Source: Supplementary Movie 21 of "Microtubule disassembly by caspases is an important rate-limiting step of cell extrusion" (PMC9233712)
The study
The authors film the notum, a single-layer epithelium on the back of the thorax of living Drosophila pupae, where some cells shrink apically and are expelled (extrusion). They test what actomyosin, microtubules and caspases do in this process.

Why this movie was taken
It is part of the drug tests on microtubules. Pupae, dissected at about 16 h after pupal formation, were injected in the thorax with DMSO only (top row, control) or with taxol in DMSO (bottom row; taxol stabilises microtubules). Middle column: E-cad::3xmKate (knock-in), marking cell-cell junctions. Right column: UAS-EB1-GFP driven by pnr-Gal4; EB1 binds growing microtubule plus ends. Left column: merge, apparently E-cad in magenta and EB1 in green. Frames are probably local projections of confocal stacks. The printed clock runs from 00:00 to 05:45 h:min; 70 frames, so about 5 min apart. No scale bar is visible in the frames supplied.

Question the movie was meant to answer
Does taxol injection change cell extrusion in the notum compared with DMSO alone, and if so, how?

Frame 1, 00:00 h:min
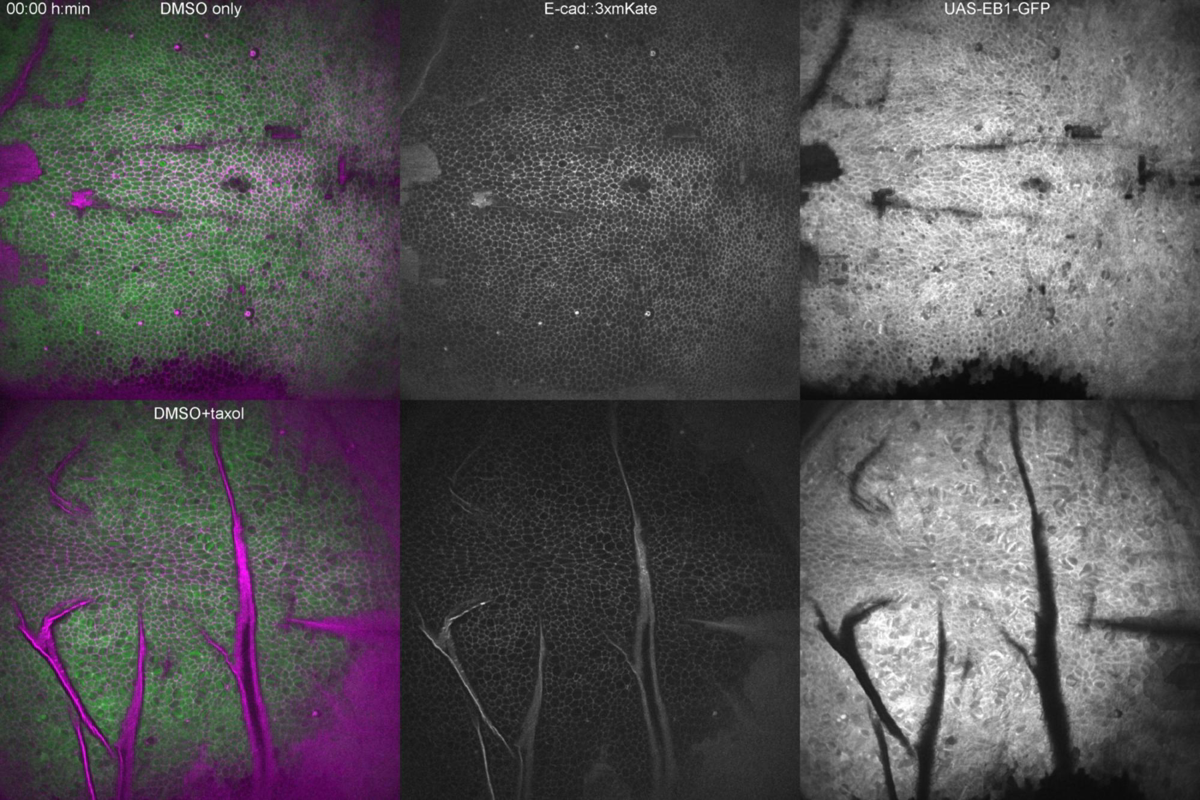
The notum is a single sheet of epithelial cells tied together by E-cadherin junctions, and it loses cells without opening gaps. In this tissue, caspase activation normally precedes most extrusions: a cell's apical face shrinks while its neighbours stay attached and close over it. Actomyosin can tighten the cell outline, while microtubules can resist deformation or carry cargo. Taxol blocks microtubule disassembly, so the experiment asks whether extrusion depends on taking this network apart or remodelling it.

Both epithelia are continuous at the start, with E-cad outlining closed polygons. EB1-GFP stops at a ragged lateral border, where the pnr domain ends. In the control, EB1 forms a fairly even meshwork around darker cell centres. In the taxol pupa, many cells instead hold thick, bright, curved EB1 bands, often along their edges, suggesting that microtubules are already bundled and the drug was acting before the clock began. EB1 normally marks growing tips, so these bands may be EB1 spread along stabilised lattice. The taxol cells also look less uniform in size and shape, though pupae may differ anyway. The long EB1-free streaks there are probably folds or overlying cuticle, which hide some cells. Extrusion rate cannot be judged yet.

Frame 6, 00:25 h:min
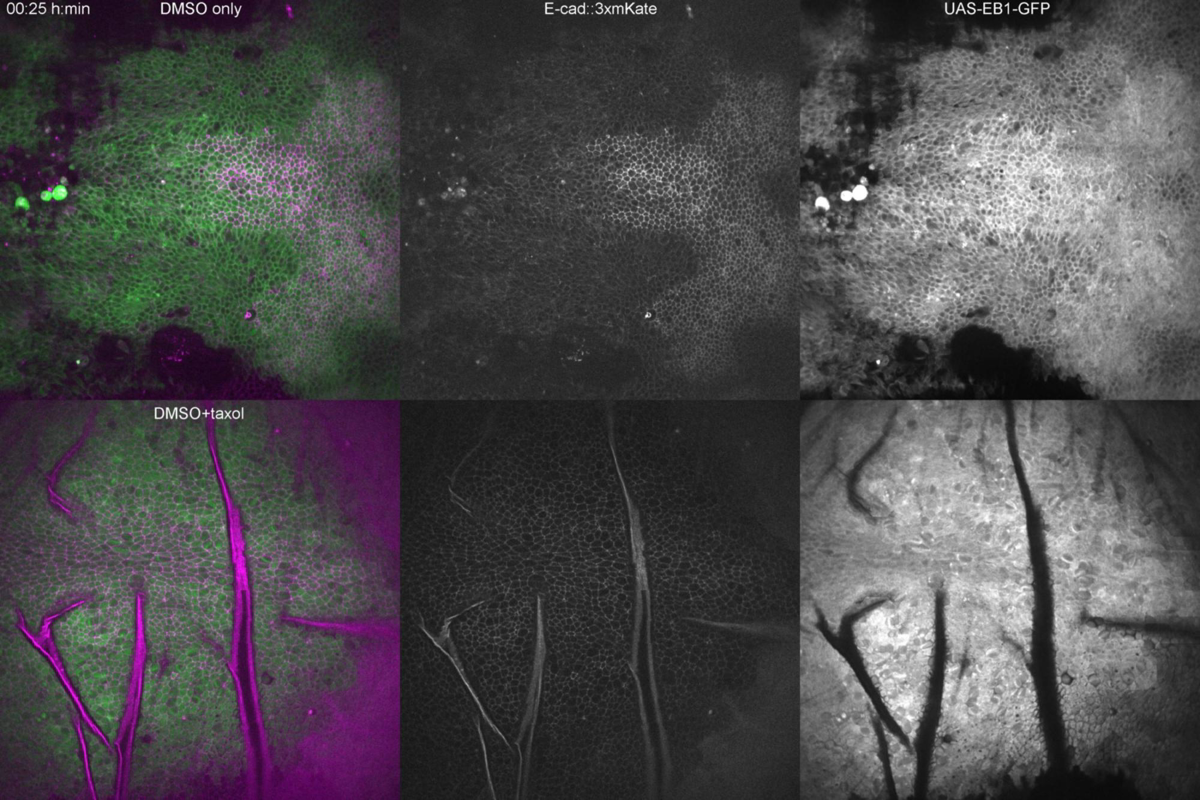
The control epithelium probably remains intact, but imaging increasingly passes below its adherens junctions. E-cad outlines vanish first toward the flanks and anterior, then survive mainly in a central and posterior patch, while EB1-GFP still outlines cells across much of the lost area. Those cells now show broad dark centres, probably nuclei excluding EB1. Junction disassembly would be expected to disrupt cell packing rather than leave this sharp-edged patch, so this is better read as depth than as mass extrusion. The bright anterior globules could be cells or debris beneath the sheet; they cannot be counted as extruded cells.

The taxol epithelium keeps its E-cad polygons throughout, with no clear wave of extrusion. Its curved EB1 bands persist in many cells to the end of the interval. Posterolaterally, beside the transverse fold, cells instead begin to look EB1-filled and separated by dark gaps, which may reflect depth. As a few control cells show similar bands, my earlier inference of taxol-induced bundling was too firm. Extrusion rates remain uncomparable over this interval.

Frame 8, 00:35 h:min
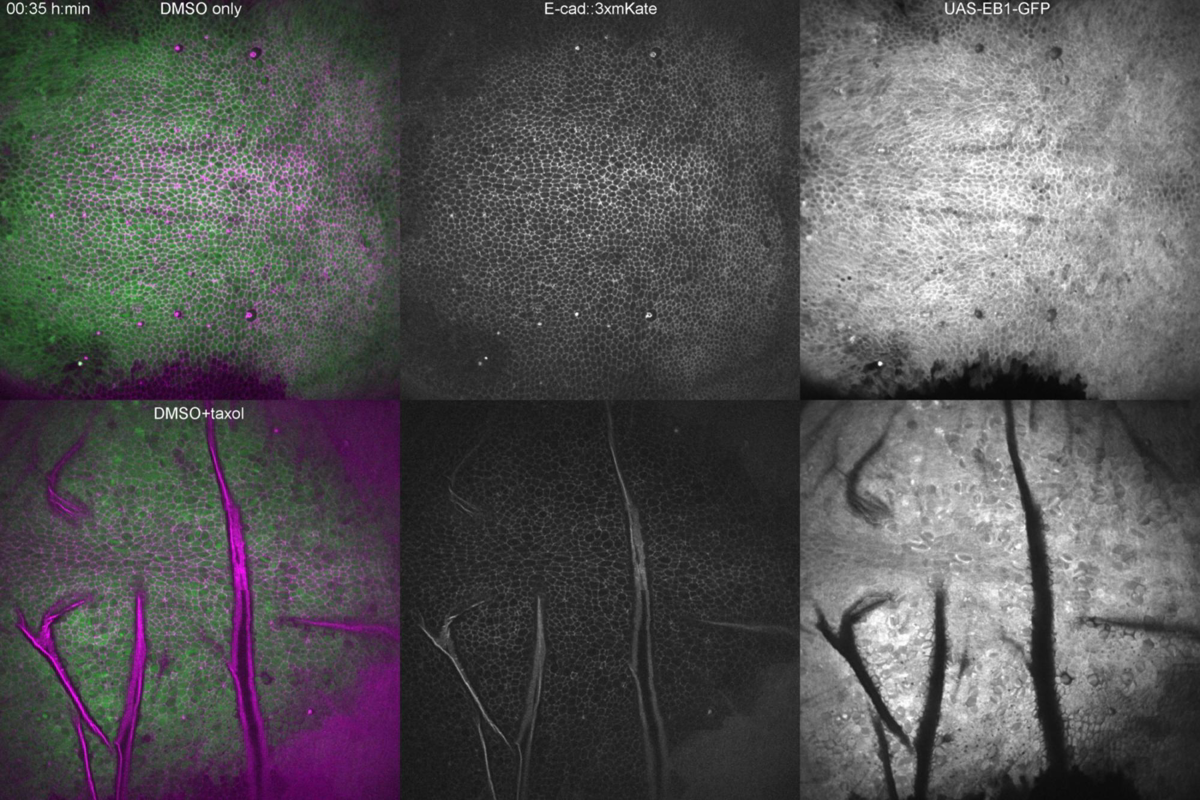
The control epithelium was intact all along. Its E-cad polygons are still patchy at 00:30, then by 00:35 they form one continuous sheet reaching the flanks and anterior. Cells could not rebuild that many junctions, already neatly packed, in five minutes, so recovery of the apical focal plane explains the change and supports the depth reading. The anterior globules drop out of view with it.

The restored sheet shows two pairs of E-cad-rich, EB1-poor spots, mirrored across the midline. They are probably the sockets of the dorsocentral bristles, and some of the smaller bright E-cad spots may be microchaete precursors, which in this tissue have small, concave apices (PMC5769646). Such small apices should not be scored as extrusions.

The taxol epithelium barely changes: its polygons stay closed, and curved or ring-like EB1 bands persist in many cells, notably near the midline. The refocused control has a finer, more even meshwork, so taxol-induced bundling regains some support, though focal depth may still differ.

In the control, at least one extrusion is probably under way. Near the midline a cluster of very small apices seen before the focus was lost has drawn together into a bright E-cad star by 00:35, as expected when neighbours converge on shrinking cells.

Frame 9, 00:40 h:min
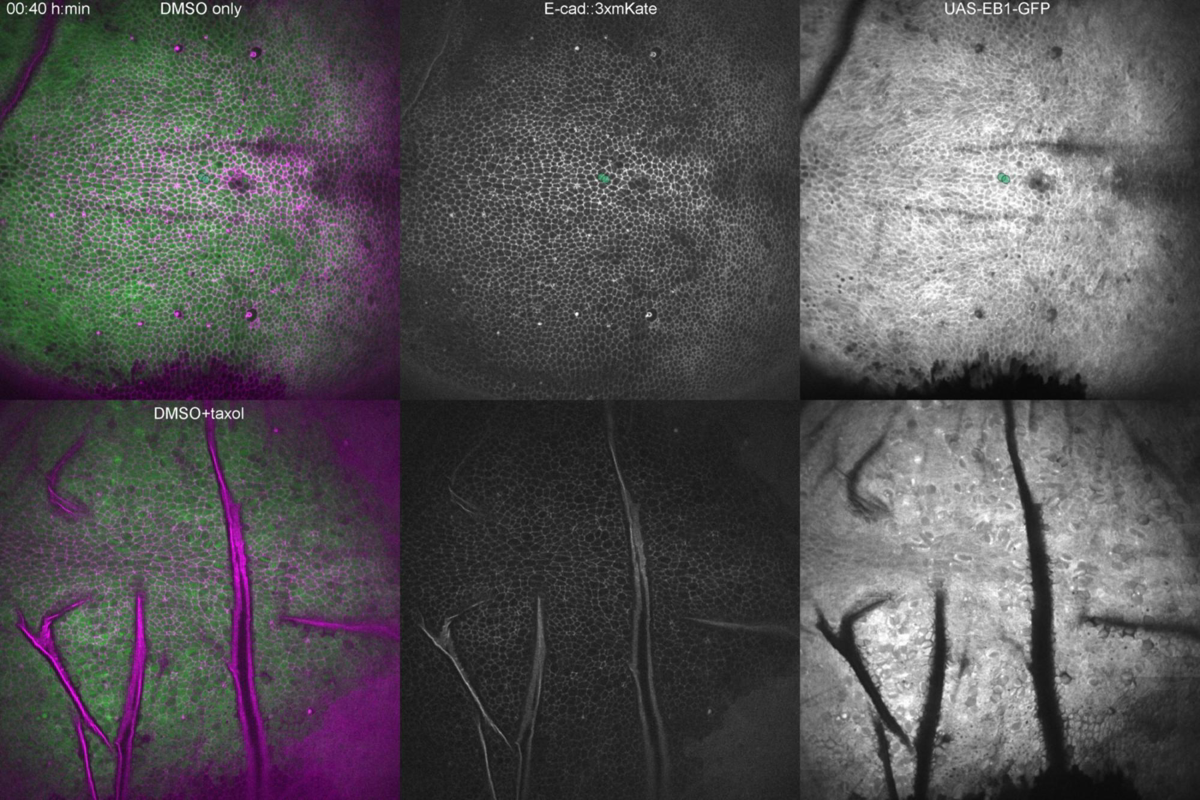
The control epithelium has probably just finished losing cells near the midline. Two touching discs, identical over E-cad and EB1, appear exactly where small apices had drawn into a bright E-cad star at 00:35. The discs are drawn-on marks, not fluorescence, and presumably the authors' tags for extruding cells. Their placement on an apex that has already collapsed suggests they mark the end of apical constriction, the point this group uses to score extrusion in other notum movies (PMC10323232). The surrounding polygons stay closed, as expected if neighbours keep their junctions while a cell leaves. If both tags are extrusions, these are adjacent or nearly adjacent losses.

Just posterior to the tags, both markers dim together in a midline patch and streaks, while a dark band appears over the anterolateral corner. Shading or a dip out of focus fits better than holes. Because such a band also arises in the control, the streaks over the taxol tissue need not be a drug effect.

The taxol sheet is essentially unchanged: its polygons and curved EB1 bands persist, and no cell is tagged. One tagged site is too few to compare rates.

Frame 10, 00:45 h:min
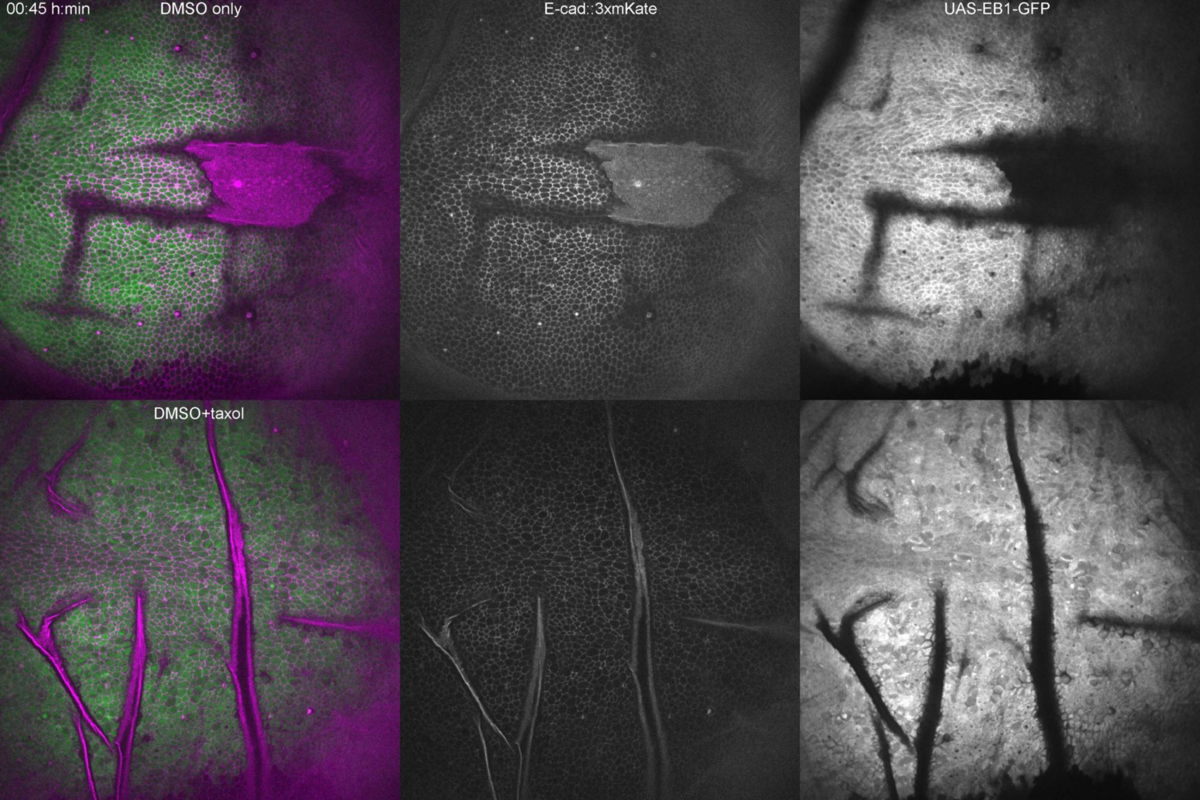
The control epithelium probably has not changed; a large posterior midline area is simply no longer being sampled. There the E-cad channel shows a uniform sheet without cell outlines and EB1-GFP is absent, as expected if the projection has picked up autofluorescent pupal cuticle above the cells. A wound or mass extrusion is unlikely: the bordering polygons keep their packing without stretching or recoiling, and the dorsocentral sockets hold their positions. The straight dark bands and dim posterior tissue fit the same depth error, so last note's midline dimming was probably its beginning.

The two extrusion tags are gone, perhaps because they mark only one time point. Their site lies at the edge of the obscured area, so I cannot tell whether neighbours have closed over those cells.

The taxol epithelium keeps closed polygons and curved EB1 bands, again without a tag. Its persistent streaks share the bright E-cad-channel, EB1-free signature, which strengthens a cuticle-fold explanation. Extrusion rates still cannot be compared.

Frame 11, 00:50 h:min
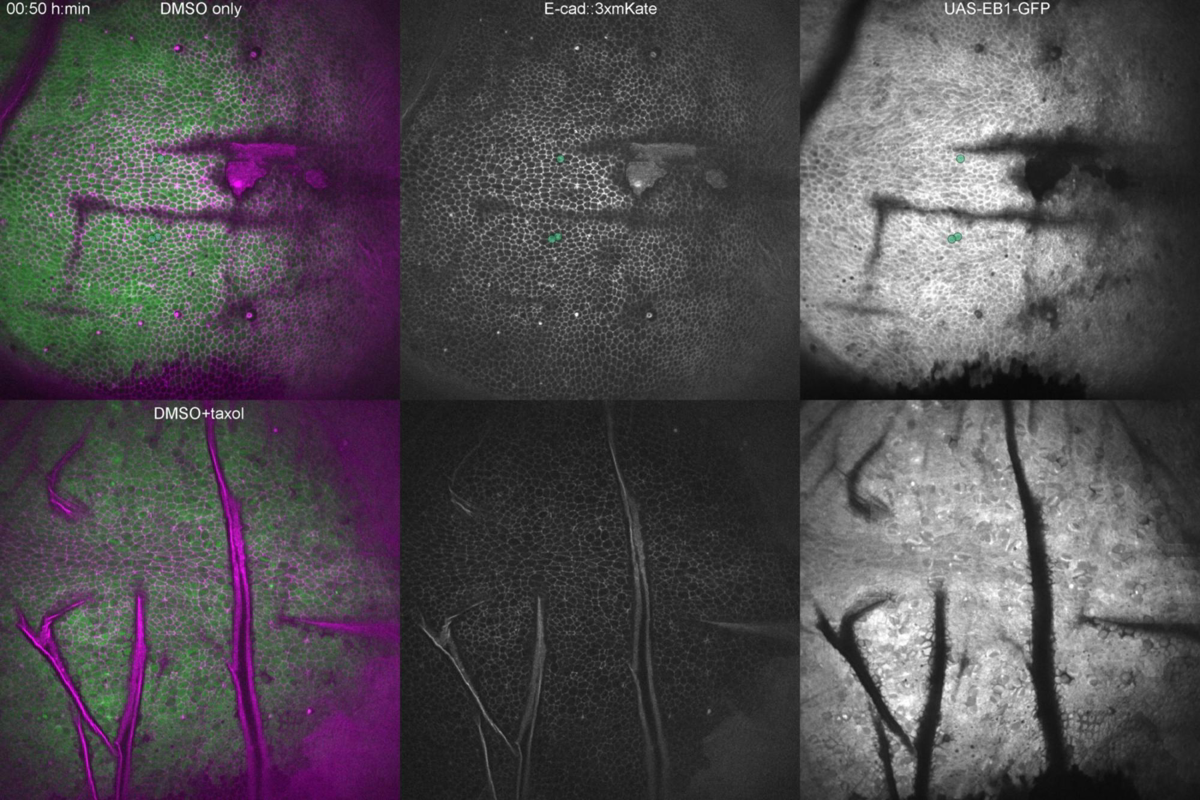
The control epithelium is losing more single cells while the sheet stays sealed. Three new tags sit on both sides of the midline, anterior to the obscured patch: one alone and two touching. At the touching pair the collapse itself can be followed: one apex has about halved in area by 00:35, is smaller still at 00:40, and has become a bright E-cad point at 00:45. Counting the earlier pair, that makes five presumed extrusions at three sites. In other work on this tissue, a cell starting extrusion triggers ERK pulses that shield its neighbours from caspases for about an hour (PMC13687027). Adjacent pairs could therefore be cells that committed before that protection took hold, though this movie does not report ERK.

Neatly packed polygons reappear over most of the posterior midline, too fast for repair, confirming that those cells had only been hidden. Small cuticle-like, EB1-free patches remain.

The taxol epithelium keeps its closed polygons and curved EB1 bands, still without a tag. This hints at fewer extrusions, but the counts are small, and its folds may conceal some.

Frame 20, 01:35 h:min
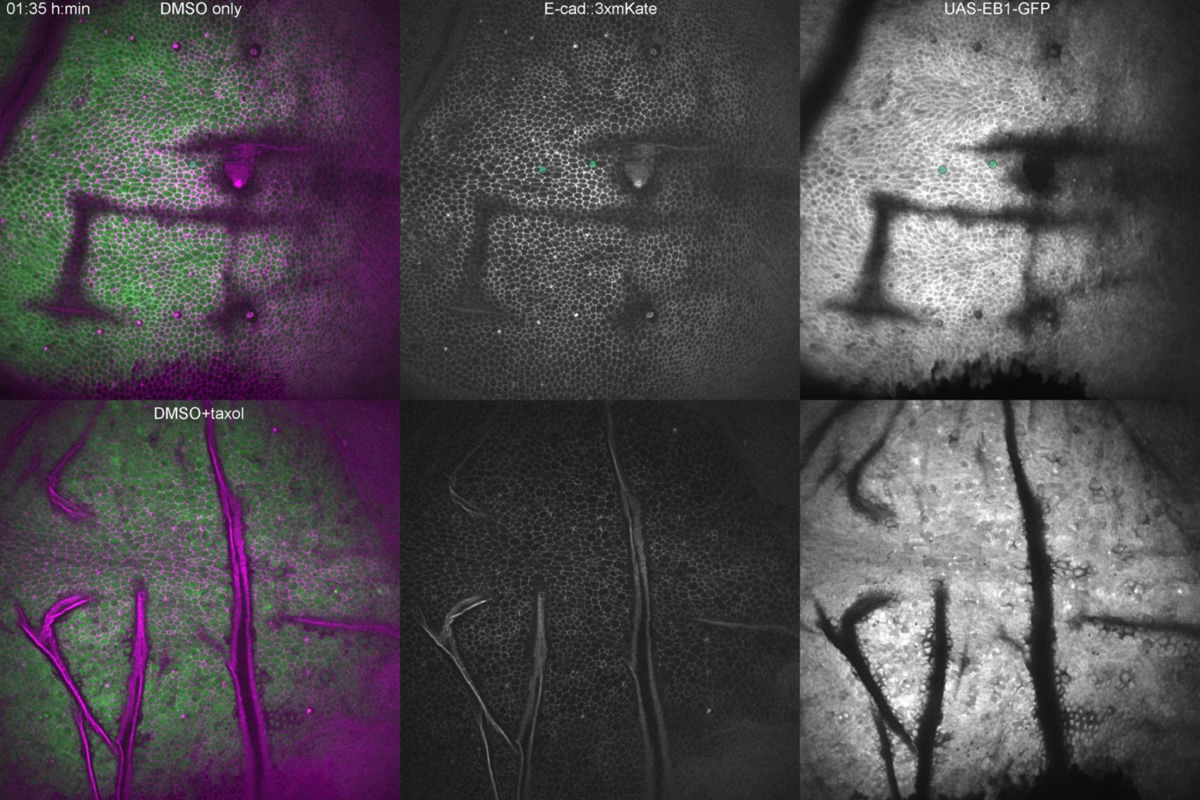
Both epithelia are now losing single cells, which argues against taxol simply blocking extrusion. The taxol pupa gains its first two tags at 01:20, just lateral to the midline, one on each side of the long transverse fold. The control gains single tags at 00:55, 01:15 and 01:25, then two at 01:30 and two at 01:35, bringing the tally to 12 against 2. Two of these lie within about a cell of a site tagged five minutes earlier, so neighbouring cells may leave in quick succession.

Apical collapse can be followed in the control: the cell tagged at 01:25 loses about two-thirds of its apical area between 00:55 and 01:15, and its neighbours then meet over it. Under taxol, one tagged site is already a bright E-cad spot well before its tag, but the dimmer junctions do not allow its speed to be compared.

Under taxol, curved EB1 bands become sparser near the midline, while more cells, especially beside the folds, appear as rounded EB1-filled profiles separated by dark gaps. Microtubules may be reorganising, but deeper sampling could look the same. The control's obscured midline patch only fluctuates.

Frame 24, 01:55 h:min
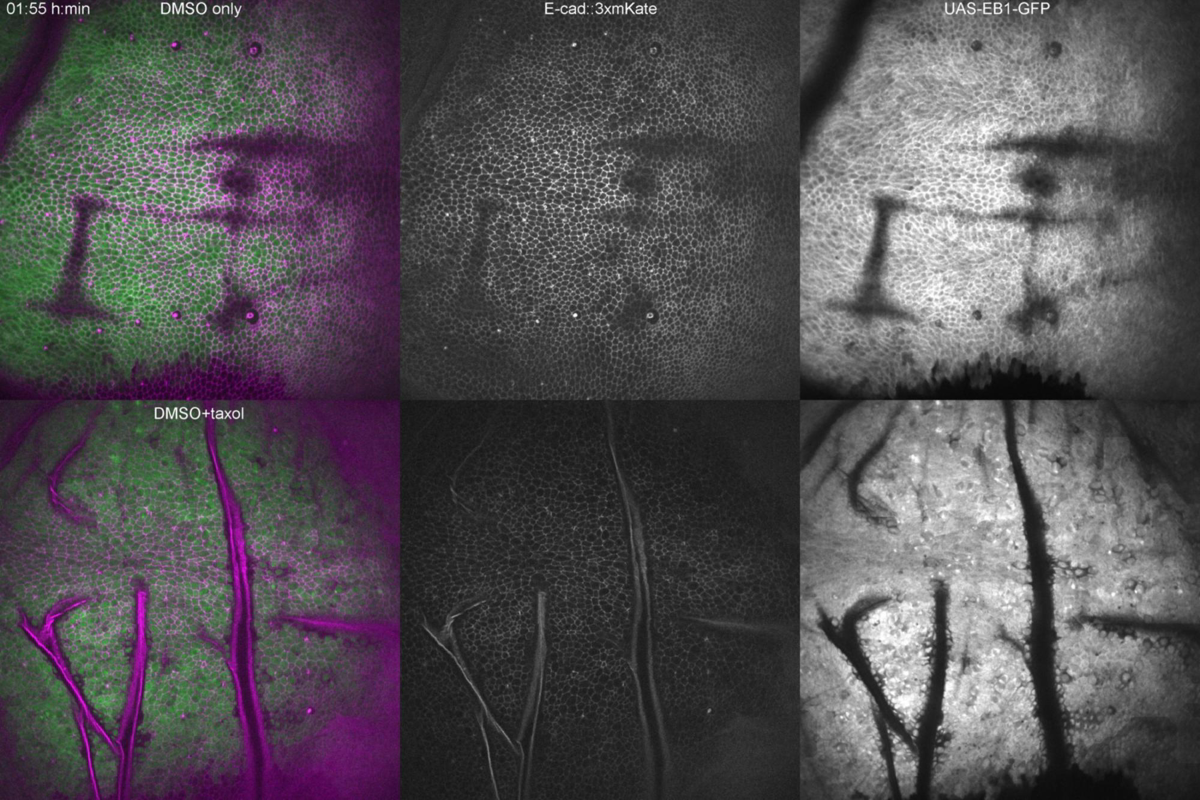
Both epithelia stay sealed through a lull: no cell in either sheet is tagged from 01:40 to 01:55. At the control's two 01:35 sites, closed E-cad polygons are visible as soon as the discs go, and no gap or lasting pit opens over the next 20 minutes. This fits tags placed at the end of each extrusion, when neighbours have already met over the departing cell. A pause this short is expected if deaths are scattered and independent, so it says nothing about taxol.

The control's midline patch loses its cell-free E-cad-channel signal at 01:50, and faint EB1 outlines appear within it. Those cells had been hidden, not lost, as with the larger patch earlier.

Under taxol, rounded EB1-filled profiles with dark gaps between them remain clustered along the folds, where the projection may cut the cells deeper. Depth is not the whole story, however. In the wedge between the converging folds, E-cad polygons stay sharp while EB1 no longer follows the cell outlines, as it partly did at the start and still does in the control. The drug may therefore be redistributing EB1 within the cells, unless the two channels were sampled at different depths.

